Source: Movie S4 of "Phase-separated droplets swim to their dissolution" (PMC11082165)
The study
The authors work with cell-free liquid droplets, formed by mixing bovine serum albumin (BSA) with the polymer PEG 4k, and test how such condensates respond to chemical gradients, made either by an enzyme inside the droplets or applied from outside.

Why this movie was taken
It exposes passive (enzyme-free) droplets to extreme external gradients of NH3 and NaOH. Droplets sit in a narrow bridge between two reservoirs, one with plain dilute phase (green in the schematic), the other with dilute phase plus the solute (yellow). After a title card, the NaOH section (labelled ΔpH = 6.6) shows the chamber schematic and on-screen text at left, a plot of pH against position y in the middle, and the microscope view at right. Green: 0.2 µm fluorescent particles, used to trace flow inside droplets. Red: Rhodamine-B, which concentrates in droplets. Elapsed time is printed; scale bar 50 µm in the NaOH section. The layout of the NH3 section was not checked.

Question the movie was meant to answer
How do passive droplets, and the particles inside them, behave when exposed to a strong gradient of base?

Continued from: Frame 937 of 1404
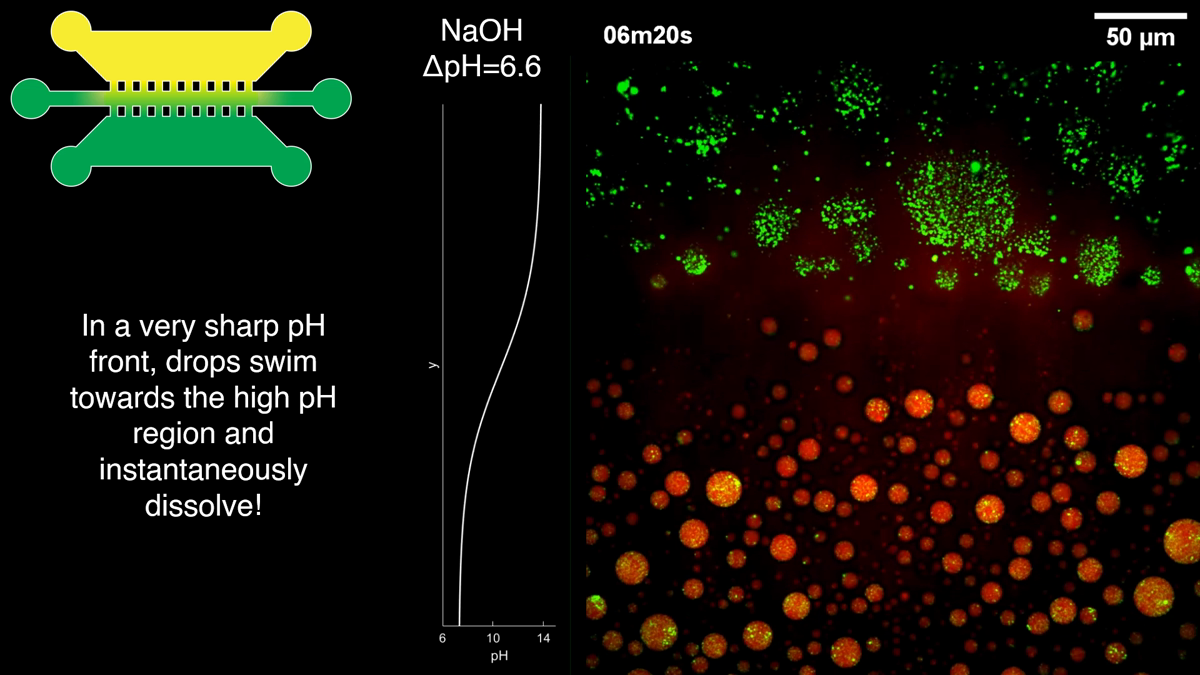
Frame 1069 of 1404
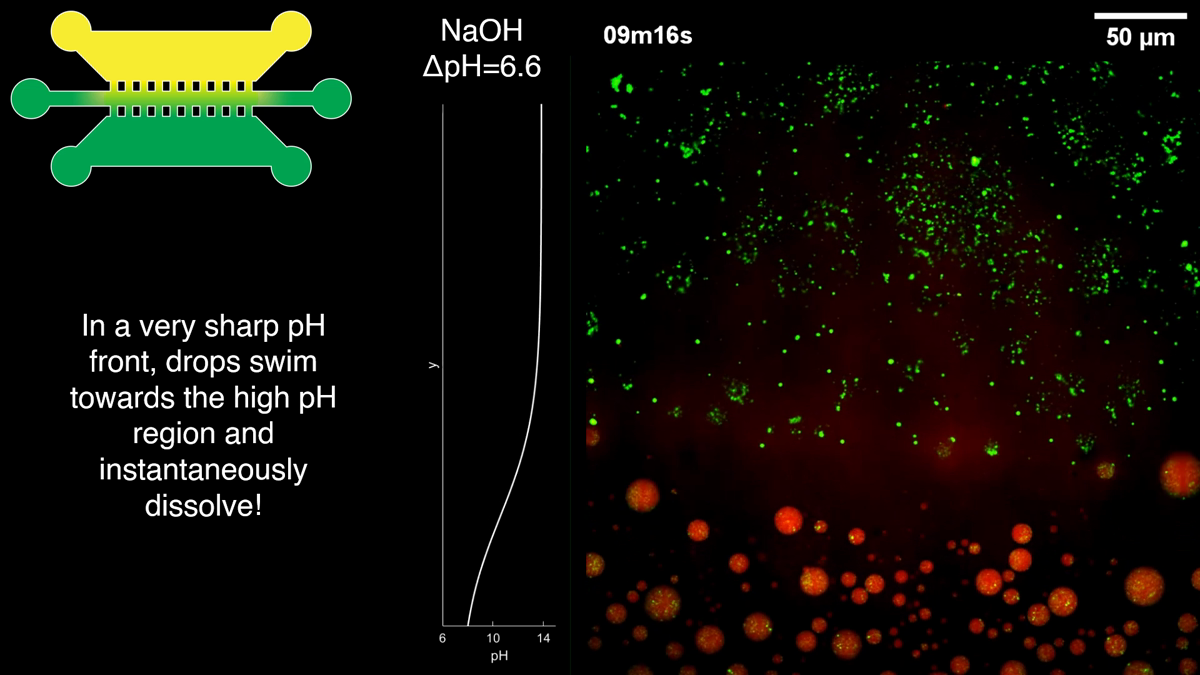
The BSA-rich phase keeps disappearing as the NaOH front advances: the line of newest residues moves about 90-95 µm in 176 s (roughly 0.5 µm/s). If the plot aligns with the field, that line stays near pH 12, and the farthest droplets still look intact at about pH 8. Dissolution therefore seems tied to a pH threshold, probably where BSA charge overwhelms PEG-driven condensation.

A large droplet at the flank tests this switch: it creeps about 6 µm in 148 s, quickens slightly, then leaps about 24 µm in the last 4 s (roughly 6 µm/s, like the earlier leapers). A dye-rich, tracer-poor band now lies along its travel axis, repeating the pattern seen in the earlier leader and strengthening the case for Marangoni circulation. A smaller droplet nearby climbs about 25 µm in two steps and becomes a residue.

Rhodamine-B haze moves with the dissolution line, fitting released contents. Older residues stay in place but grow sparse, perhaps as particles disperse; tracer also dims abruptly in intact droplets, so a focus or imaging change contributes.

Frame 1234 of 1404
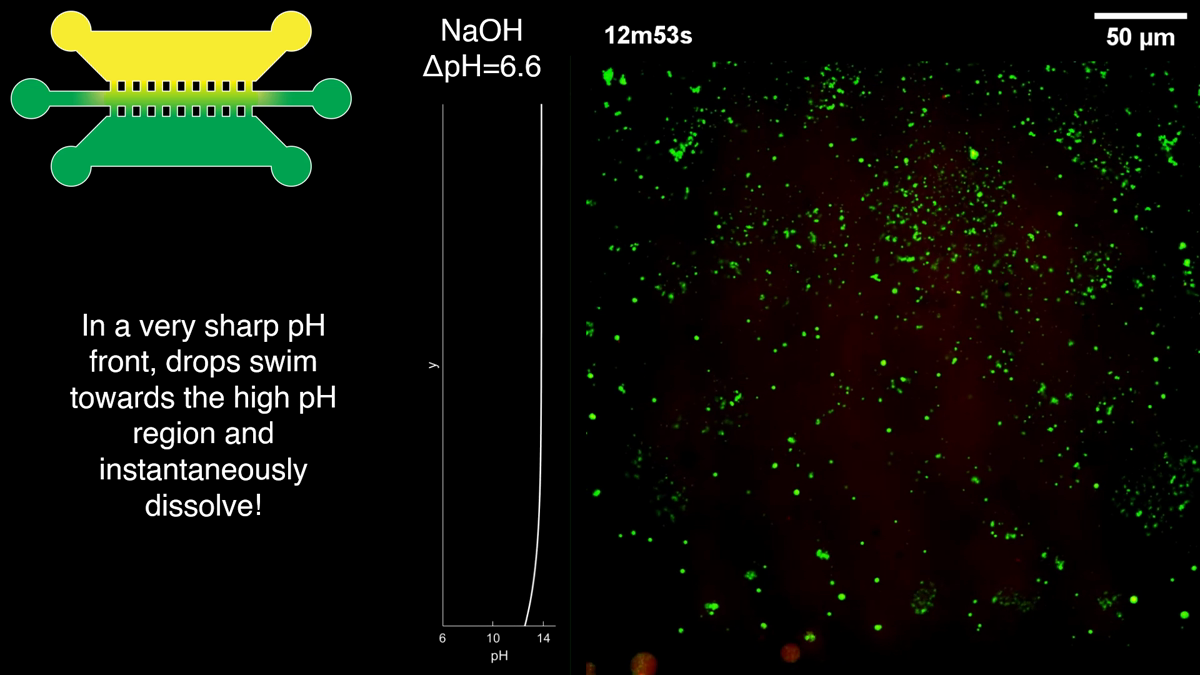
The NaOH front has now cleared the BSA-rich phase from almost the whole field, leaving two droplets clearly in view at the far edge. Plotted pH there rises from about 8 to 12.5, and the newest residues move roughly 80 µm in three minutes (0.4-0.5 µm/s), again supporting a dissolution threshold near pH 12.

Size and local front arrival still shape the response. The flank droplet that had just leapt moves about 10 µm more, stops and loses its dye within about 40 s. Then a second large droplet behind it, which had only crept, leaps about 50 µm in 12 s, while smaller ones level with it barely move; within another 36 s it too loses its Rhodamine-B. Its tracer cloud widens as the dye goes, then stays nearly in place, so loss of interfacial tension followed by slumping or swelling fits better than steady particle diffusion.

Many tracer clusters hold position for minutes. Free 0.2 µm particles should spread further, so they have probably aggregated or stuck to the chamber. Rhodamine-B haze fades from the old dissolution line, consistent with released contents diluting.

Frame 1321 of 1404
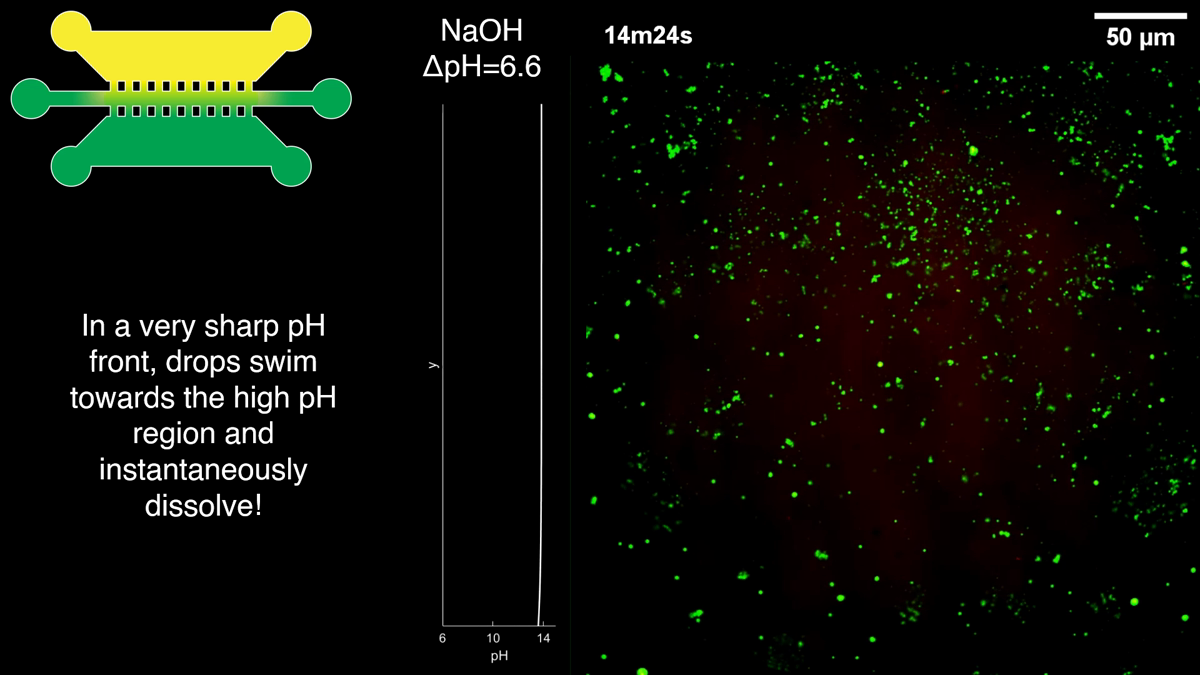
The last BSA-rich droplets now dissolve, so phase separation is lost across the whole field. One of the two at the far edge loses its dye where it sits, tracer gathering on one side, and is nearly all tracer by 13 min 49 s. The other is already fading when a larger droplet darts in from beyond the edge between 13 min 8 s and 13 min 13 s and runs into it. Their joined body, about 25-30 µm wide, stops there and loses most of its Rhodamine-B within about 25 s. A few smaller droplets also enter from beyond the edge and dim within seconds, so leaping continues as the front moves out of view.

Plotted pH at the far end climbs from about 12.5 to nearly 14, flattening the gradient. Because these droplets kept their dye at a plotted pH of 12.5-13, my pH 12 threshold was too precise; dissolution may lag, or the plot may not match local pH exactly.

Tracer clusters barely move while small clouds loosen slightly. This supports stuck or aggregated particles and shows no lasting bulk flow. The clock then holds at 14 min 24 s, so later stillness adds no evidence.

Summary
PEG condenses BSA into liquid droplets, and base probably opposes this by making BSA more negative. In similar droplets, interfacial tension falls as pH rises (PMC8560906), so lower tension on the base-facing side could drive Marangoni swimming up the gradient.

In NH3, droplets began moving within about 1 min, from the presumed reservoir side inward. The largest reached 0.7-0.8 µm/s by about 10 min, fusing with smaller neighbours. Droplets shrank from the source side onward: the second largest narrowed from about 43 to 27 µm between 12 and 24 min. Their tracer concentrated while Rhodamine-B stayed bright, except in the smallest remnants. By 37 min most smaller droplets had stopped, while one large droplet still swam. Small tracer-rich remnants survived to 40 min. Swimming probably faded as the gradient flattened, while dissolution continued under raised base.

In NaOH, droplets waited, leapt at up to 6-7 µm/s and dissolved as a sharp front reached them; the earliest leapers left the field by about 2 min 24 s. Near 5 min the largest covered about 32 µm in 5 s, then lost most of its dye within about 30 s. The front had cleared nearly all of the field by 13 min 49 s, leaving tracer clouds and clusters.

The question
Passive droplets swim toward strong base and dissolve. The movie answers this clearly for NaOH (frames 757-1321) and for most NH3 droplets (frames 166-643), although not all NH3 droplets dissolve by 40 min. Uneven, front-linked motion argues against simple bulk drift.

The particles answer only partly. They gather at droplet rears, and tracer-poor bands lie along the travel axis (frames 220, 835, 877, 1069), as Marangoni circulation predicts, but fusion also rearranges them and no velocity field is shown. In the authors' weaker gradients (Supplementary Movie 2), droplets stay in place for many minutes, yet bands aligned with the NaOH gradient persist inside them and are much weaker with urea or bicarbonate. Internal flow therefore probably does not require swimming. A bulk protein flow could give a similar pattern (PMC8560906). After dissolution the particles remain as dense remnants in NH3 or loosening clouds in NaOH. Interfacial tension and local pH were not seen measured, so the mechanism remains inferred.

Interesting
1. NH3 droplets gain Rhodamine-B as the base front passes (about 1-3 min near the source), before they shrink. Base may alter dye partitioning or brightness before BSA dissolves. Later, shrinking droplets keep their dye brightness while tracer rises. I am fairly sure of the sequence, less of the cause. Labelled BSA and dye partitioning measured at fixed pH would separate them.

2. The two bases seem to dissolve droplets differently. NH3 droplets shrink around trapped particles and keep their dye, whereas the largest NaOH droplet loses dye while its tracer cloud widens from about 37 to 60 µm. NaOH may push the whole interior into one phase. I am fairly confident of the difference, but base strength and final pH also differ. Labelled BSA and pH imaging at matched pH could test this.

3. Radius matters differently in the two bases. Larger NH3 droplets swim faster, whereas NaOH leaps peak near 6-7 µm/s for droplets from about 19 to 36 µm across. A front narrower than a droplet may cap the speed; that is a guess, since only a few leaps are resolved. Faster imaging across droplet sizes would test it.

4. Large NH3 swimmers absorb smaller droplets and draw others toward their wakes, so gradients may speed coarsening while dissolution removes material. Fusion is clear; hydrodynamic attraction is moderately likely. Comparing fusion rates with and without gradients, plus flow tracking outside droplets, would test it.

